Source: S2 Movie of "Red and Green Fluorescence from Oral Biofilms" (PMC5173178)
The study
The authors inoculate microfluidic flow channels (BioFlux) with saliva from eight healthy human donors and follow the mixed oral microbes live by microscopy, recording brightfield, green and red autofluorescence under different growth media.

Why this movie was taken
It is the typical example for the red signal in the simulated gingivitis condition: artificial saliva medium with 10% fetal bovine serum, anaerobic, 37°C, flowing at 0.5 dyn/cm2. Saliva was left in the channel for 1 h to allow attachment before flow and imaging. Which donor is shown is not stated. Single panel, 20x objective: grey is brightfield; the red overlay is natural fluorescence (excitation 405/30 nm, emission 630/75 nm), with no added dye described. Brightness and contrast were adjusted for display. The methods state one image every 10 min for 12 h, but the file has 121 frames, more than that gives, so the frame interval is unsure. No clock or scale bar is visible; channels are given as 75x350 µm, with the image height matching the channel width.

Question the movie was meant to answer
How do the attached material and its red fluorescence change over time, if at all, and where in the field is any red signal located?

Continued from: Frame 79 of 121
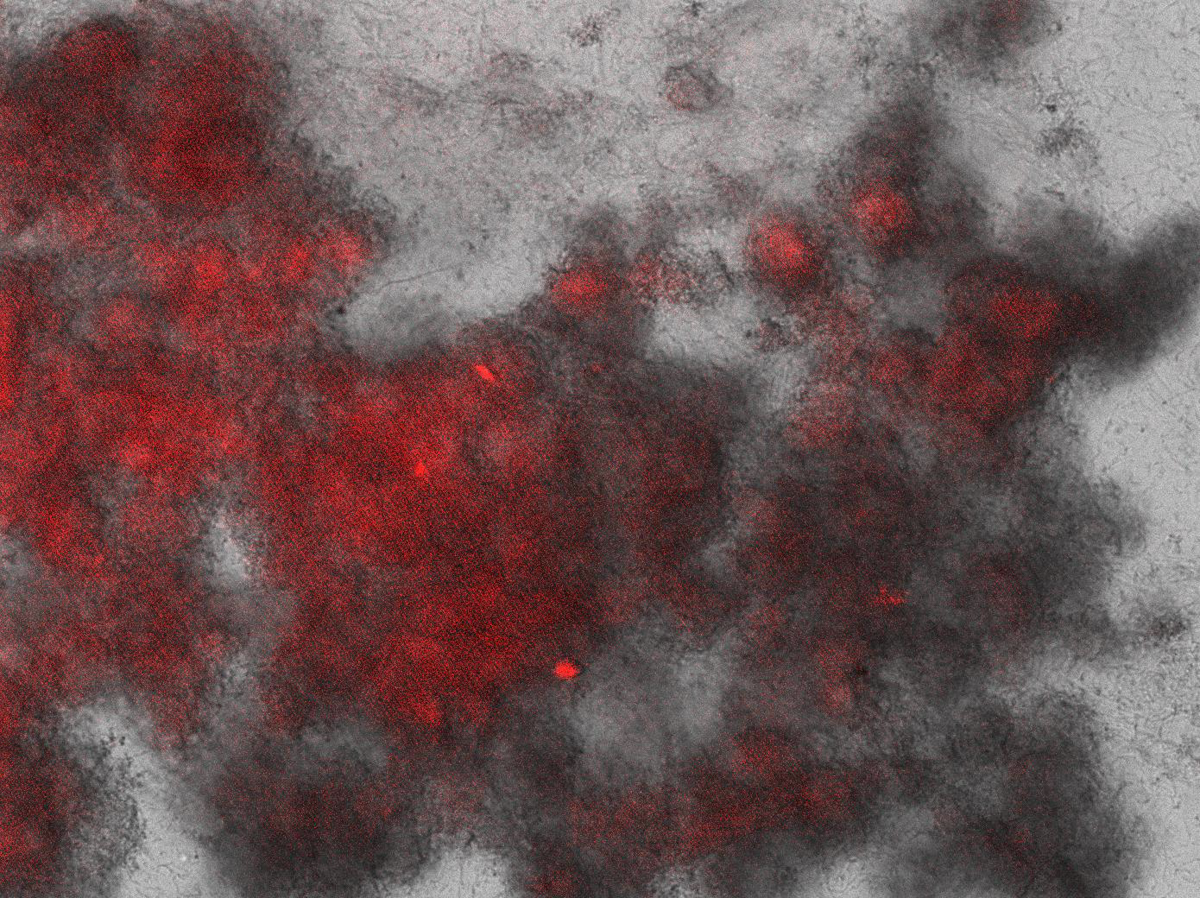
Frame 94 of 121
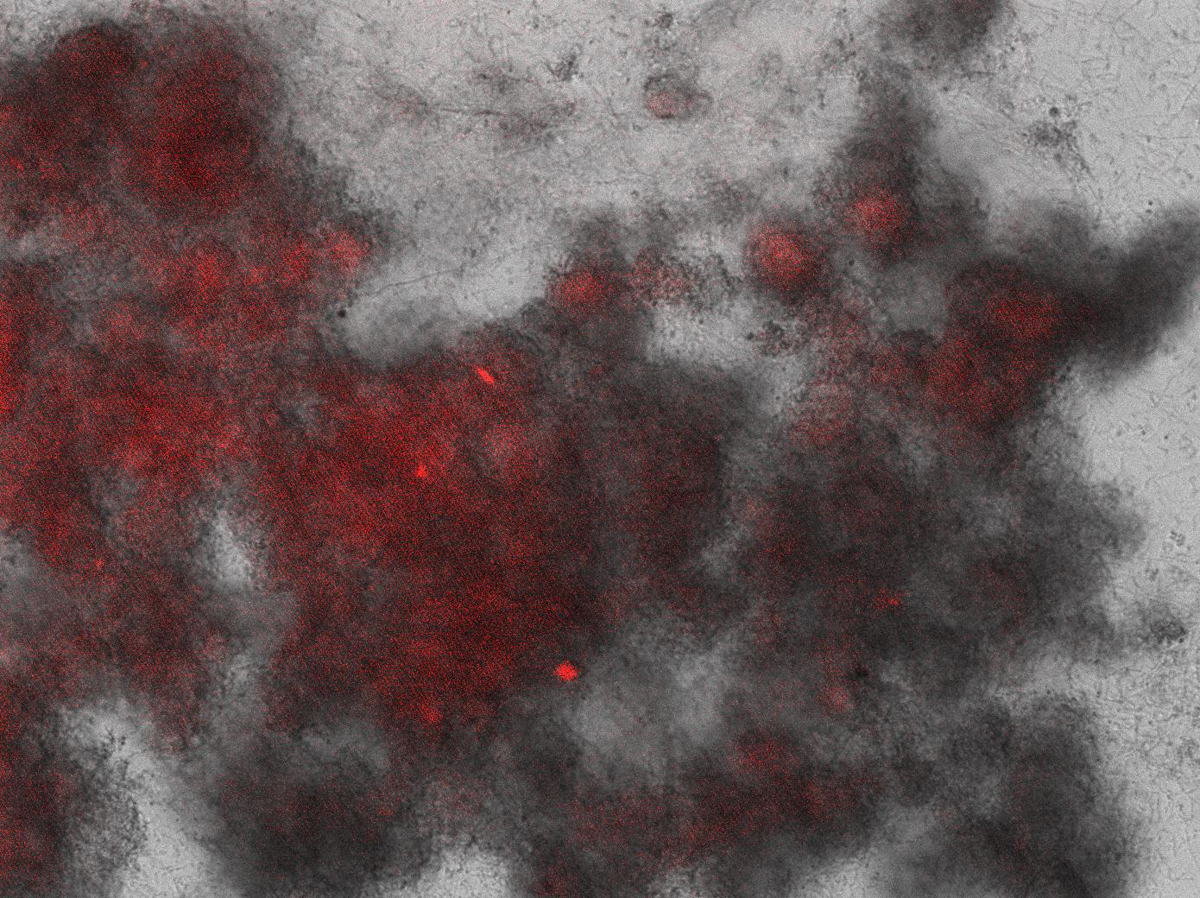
The jammed mat loses a little more fluorescence and then levels off, while its biomass stays in place. Its holes, dark clusters and outer edge barely change, so neither sloughing nor vigorous local growth is evident. Averaged over neighbouring frames, the upstream glow falls by about a quarter during the first half of the interval and the downstream upper clusters by about a fifth; both then hold roughly level. Single frames mislead here, because the whole mat flickers by some 10–20%, upstream and downstream together and partly in step with green autofluorescence, as expected from varying illumination or detection. The shared slow loss could reflect repeated violet exposure, conversion of porphyrin to haem, or reduced synthesis as nutrients run short inside the mat; the movie cannot separate these.

The compact body and the rod-like focus persist, although display saturation could hide some loss in the compact body. Another tiny sharp focus stands out upstream as the glow fades around it; it was already faintly visible, so it is probably unmasked rather than newly made.

The loose aggregates creep only about 6–8 µm further upstream, and the darker mass about 10 µm. This progressive slowing favours gradual relaxation of threads, though weakening diverted flow would also fit.

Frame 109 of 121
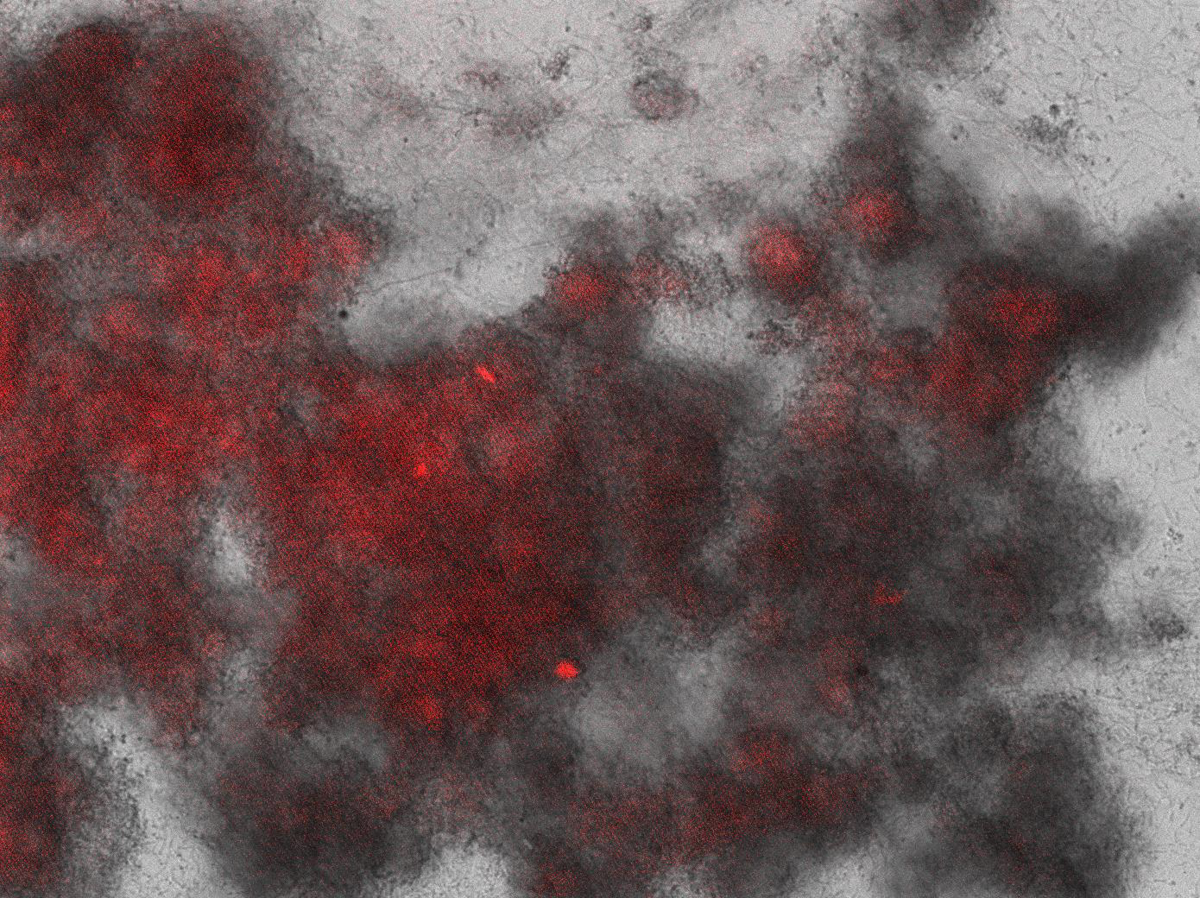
The jammed mat has stopped losing fluorescence overall. The upstream glow and the downstream upper clusters stay near the level they had reached, apart from a shallow dip and recovery that both share. Green autofluorescence dips at the same time, so that excursion probably comes from illumination or detection rather than metabolism. The interval ends slightly brighter than it began, but within the frame-to-frame flicker. The compact body and rod-like focus remain steady. The mat's holes, dark clusters and edges stay in place, so neither sloughing nor obvious growth hides a change in signal.

If porphyrin is the source, a level signal fits slow synthesis balancing conversion, export and bleaching, or a residual pool that resists loss. Continued one-way bleaching of the whole pool fits less well, since the decline should have gone on, unless little bleachable pigment remains. The movie cannot tell active turnover from a stable residue.

The loose aggregates beside the mat creep only another 3–5 µm upstream, less than before, as expected if tension in the threads is nearly spent. Their neighbourhood gains no distinct signal, so fluorescence stays confined to the mat and its clusters.

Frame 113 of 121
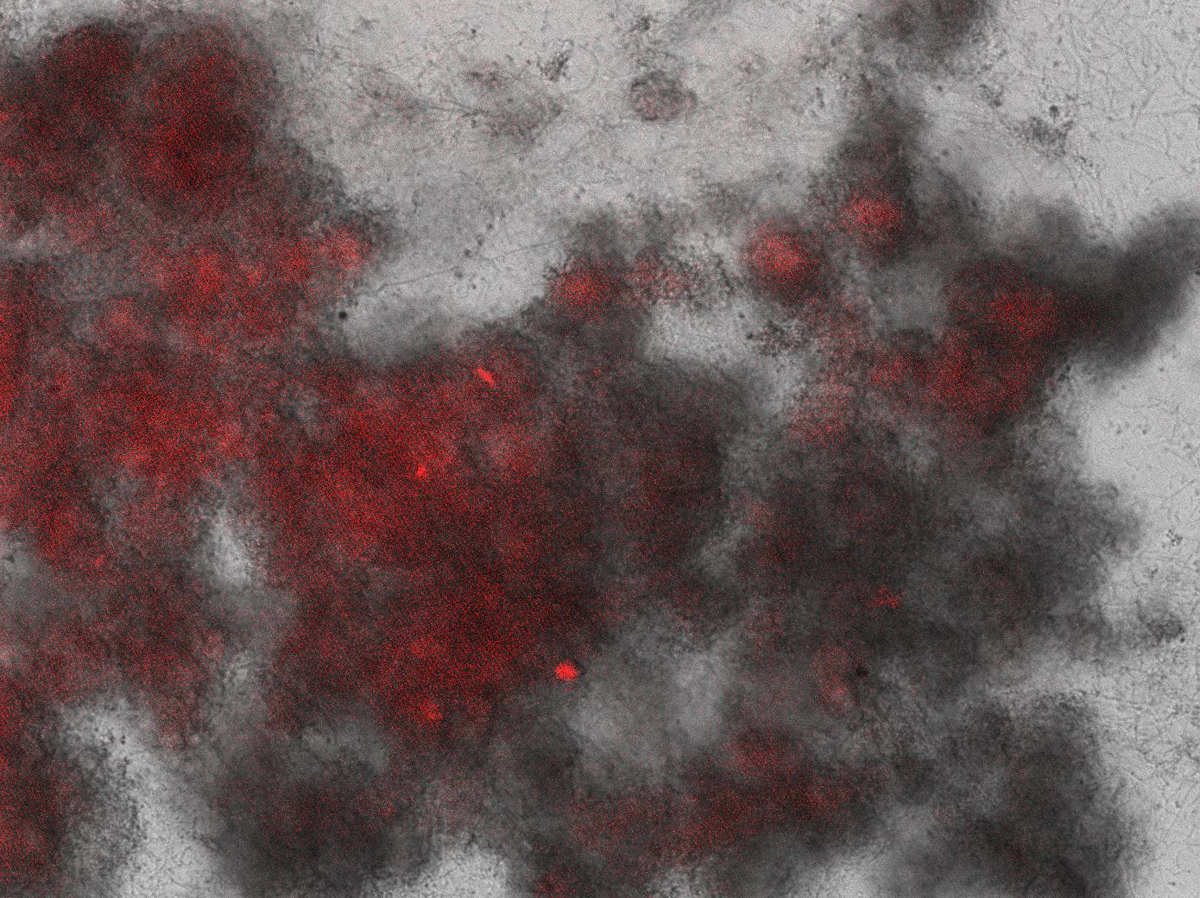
The jammed mat is in a near-steady state, with neither its biomass nor its fluorescence clearly changing. The upstream glow rises and falls between neighbouring frames and ends slightly weaker, which is within that flicker. The possible small gain in the last interval therefore did not build into a new rise. The downstream upper clusters, compact body and rod-like focus also hold their signal. If porphyrin is the source, slow turnover or a stable residue both still fit, and a few more frames of level signal cannot separate them.

The loose aggregates beside the mat have almost stopped, moving less than 1 µm upstream in four frames. This is only slightly slower than their average pace over the previous interval, so the creep is tailing off rather than ending abruptly. That fits threads whose tension is nearly spent, although weakening diverted flow would look the same. Threads on the exposed surface downstream look crisper, probably because focus shifted slightly rather than because they grew. They remain dark, so fluorescence stays with the mat's clusters and the few particles.

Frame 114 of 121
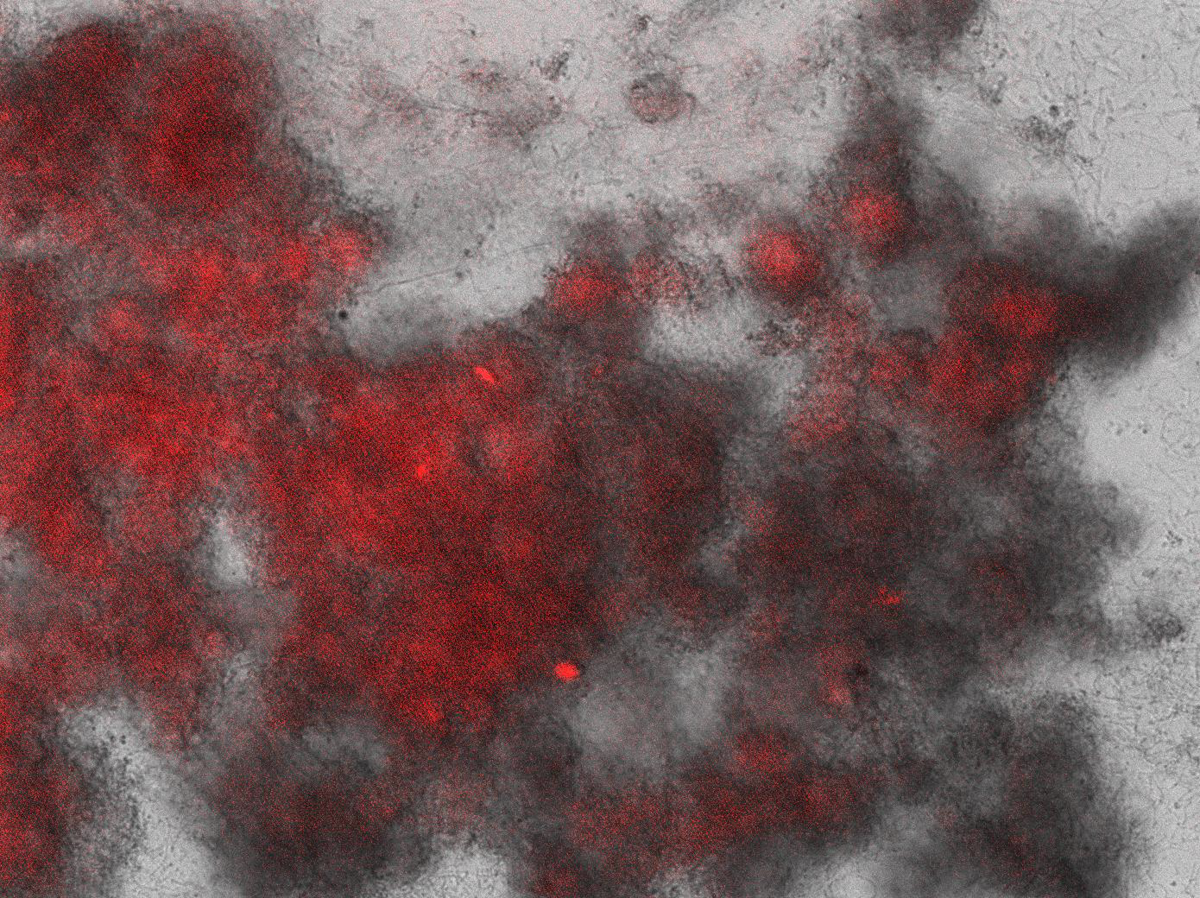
The jammed mat's fluorescence rises abruptly within one interval, by roughly 60% in the upstream glow, while its biomass stays in place, so neither growth nor newly captured material explains the gain. The upstream glow, the downstream upper clusters and the lower clusters all strengthen together, and even the loose aggregates and pale areas beside the mat gain a faint tint. Holes, dark clusters and the mat's edge keep their positions.

This synchrony differs from the earlier staggered rises, when particular clusters brightened while others faded. A sudden shared burst of porphyrin synthesis would require a common trigger, such as a change in nutrients or oxygen, and none is visible. Green autofluorescence, recorded separately in the same field, jumps by about a fifth in the same frame, and so does that of the inert-looking compact body, by a smaller amount. Pigment synthesis would not be expected to raise both signals in mat, particle and background at once, so a change in illumination or detection is much more likely. The compact body's red signal is too near display saturation to show its full share. Later frames must show whether the gain lasts, though persistence alone would not prove new pigment.

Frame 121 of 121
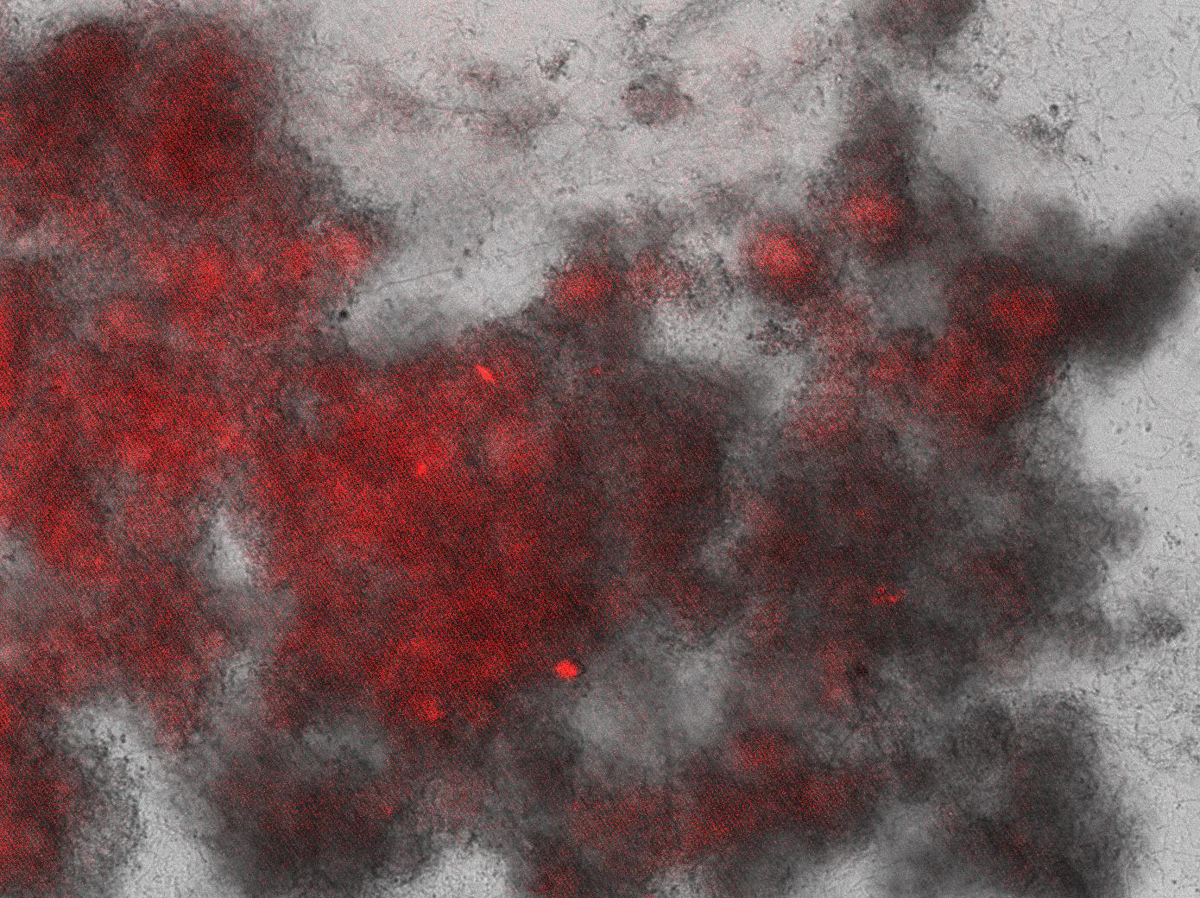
The jammed mat ends the movie holding its biomass in place, while its fluorescence flickers as a whole rather than following a metabolic trend. Essentially all of the sudden gain in the last note is gone one frame later. The signal then rises a little, drops back to its earlier level, and jumps again only in the last frame, staying slightly below the previous peak. The upstream glow and downstream upper clusters change together, and green autofluorescence in the same field rises and falls with them, while the holes and mat edge stay put. Bacteria would be unlikely to lose and regain a porphyrin pool in such synchrony, so varying illumination or detection remains the likelier cause. The final rise is not good evidence of new pigment.

The loose aggregates creep only about 1 µm more, and the threads on the exposed surface remain dark. The lasting pattern is patchy fluorescence from two kinds of source: compact particles imported with captured biomass, which also emit green and hardly change, and clusters within the mat whose nearly pure red signal rose and fell, probably as their pigment metabolism changed. The producers and pigment remain unidentified.

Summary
Salivary microbes attach, grow into microcolonies and threads, and are repeatedly stripped and replaced by flow. Times assume 10 min per frame; if the file spans 12 h, multiply by 0.6. Small clusters on nearly bare surface (frame 1) gave way to thickened microcolonies and long threads by frame 16 (about 2.5 h). Between frames 22 and 31 (3.5–5 h), mats too large to have grown in place lodged and sloughed within single intervals, probably after tearing loose upstream, while anchored clusters regrew. From frame 31 to 38 a mat advanced, stalled, then slid about 150–240 µm as a cohesive mass before jamming. Its clusters then brightened in place. Lower clusters peaked near frame 49 (8 h), the downstream upper group at frames 51–55, and the upstream half near frame 55 (9 h), before each faded. Loss slowed and levelled off by about frame 85 (14 h). Later flicker, including jumps at frames 114 and 121, is probably instrumental, because green fluorescence of the same field jumps with it. Most of the mat stayed throughout this last phase.

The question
The movie answers where and when clearly, but why only partly. Attached material grew from scattered clusters to a mat covering most of the field (frames 1, 24, 37, 79, 121), mostly through capture. The 630 nm signal was absent at first and appeared in a small compact cluster at frame 8, then came and went with captured biomass (frames 21–31). Most of these early foci also emit green in the companion recording, so they are probably particles or debris rather than porphyrin-filled cells. Rounded clusters with almost purely red signal become prominent from frames 32–37; they rose in place (frames 37–55) and fell unevenly (frames 49–85), leaving a patchy residue. Threads and exposed microcolonies stay largely dark. Porphyrin is plausible for the clusters, and cultured *Prevotella intermedia* and *Actinomyces naeslundii* on blood agar emit at 632 nm like protoporphyrin IX (PMC10137314). Neither pigment nor producer is identified here, and bleaching or display scaling could alter intensities.

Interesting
1. The red flare moves through the mat out of step, broadly from the lower and downstream clusters toward upstream (frames 45–64), and fades while biomass remains and green autofluorescence rises. Producers may convert porphyrin to haem as they age or as nutrients change; *P. intermedia* cultures do emit less at 634 nm with age (PMC4956196). I am moderately confident that local state matters, because bleaching contributes an unknown share. Vary violet exposure, add haemin, and combine emission spectra with species-specific FISH.

2. Threads may act as a capture net and as tethers: drifting masses lodge among them, and the mat slides as a deformable whole (frames 30–38). Capture is nearly certain; the threads' role is probable. Track upstream biomass, then compare capture and sloughing after matrix-degrading enzymes or with communities lacking thread-formers.

3. Loose aggregates beside the jammed mat creep upstream ever more slowly: 12–21 µm, 10–14, 6–8 and 3–5 µm in successive 15-frame intervals, then under 2 µm in the last 12 frames (frames 49–121). Stretched threads may be relaxing viscoelastically, but flow diverted by the mat would also fit; confidence is low. Stop flow briefly or add tracer beads: relaxation should continue without flow, whereas drift in diverted flow should stop.

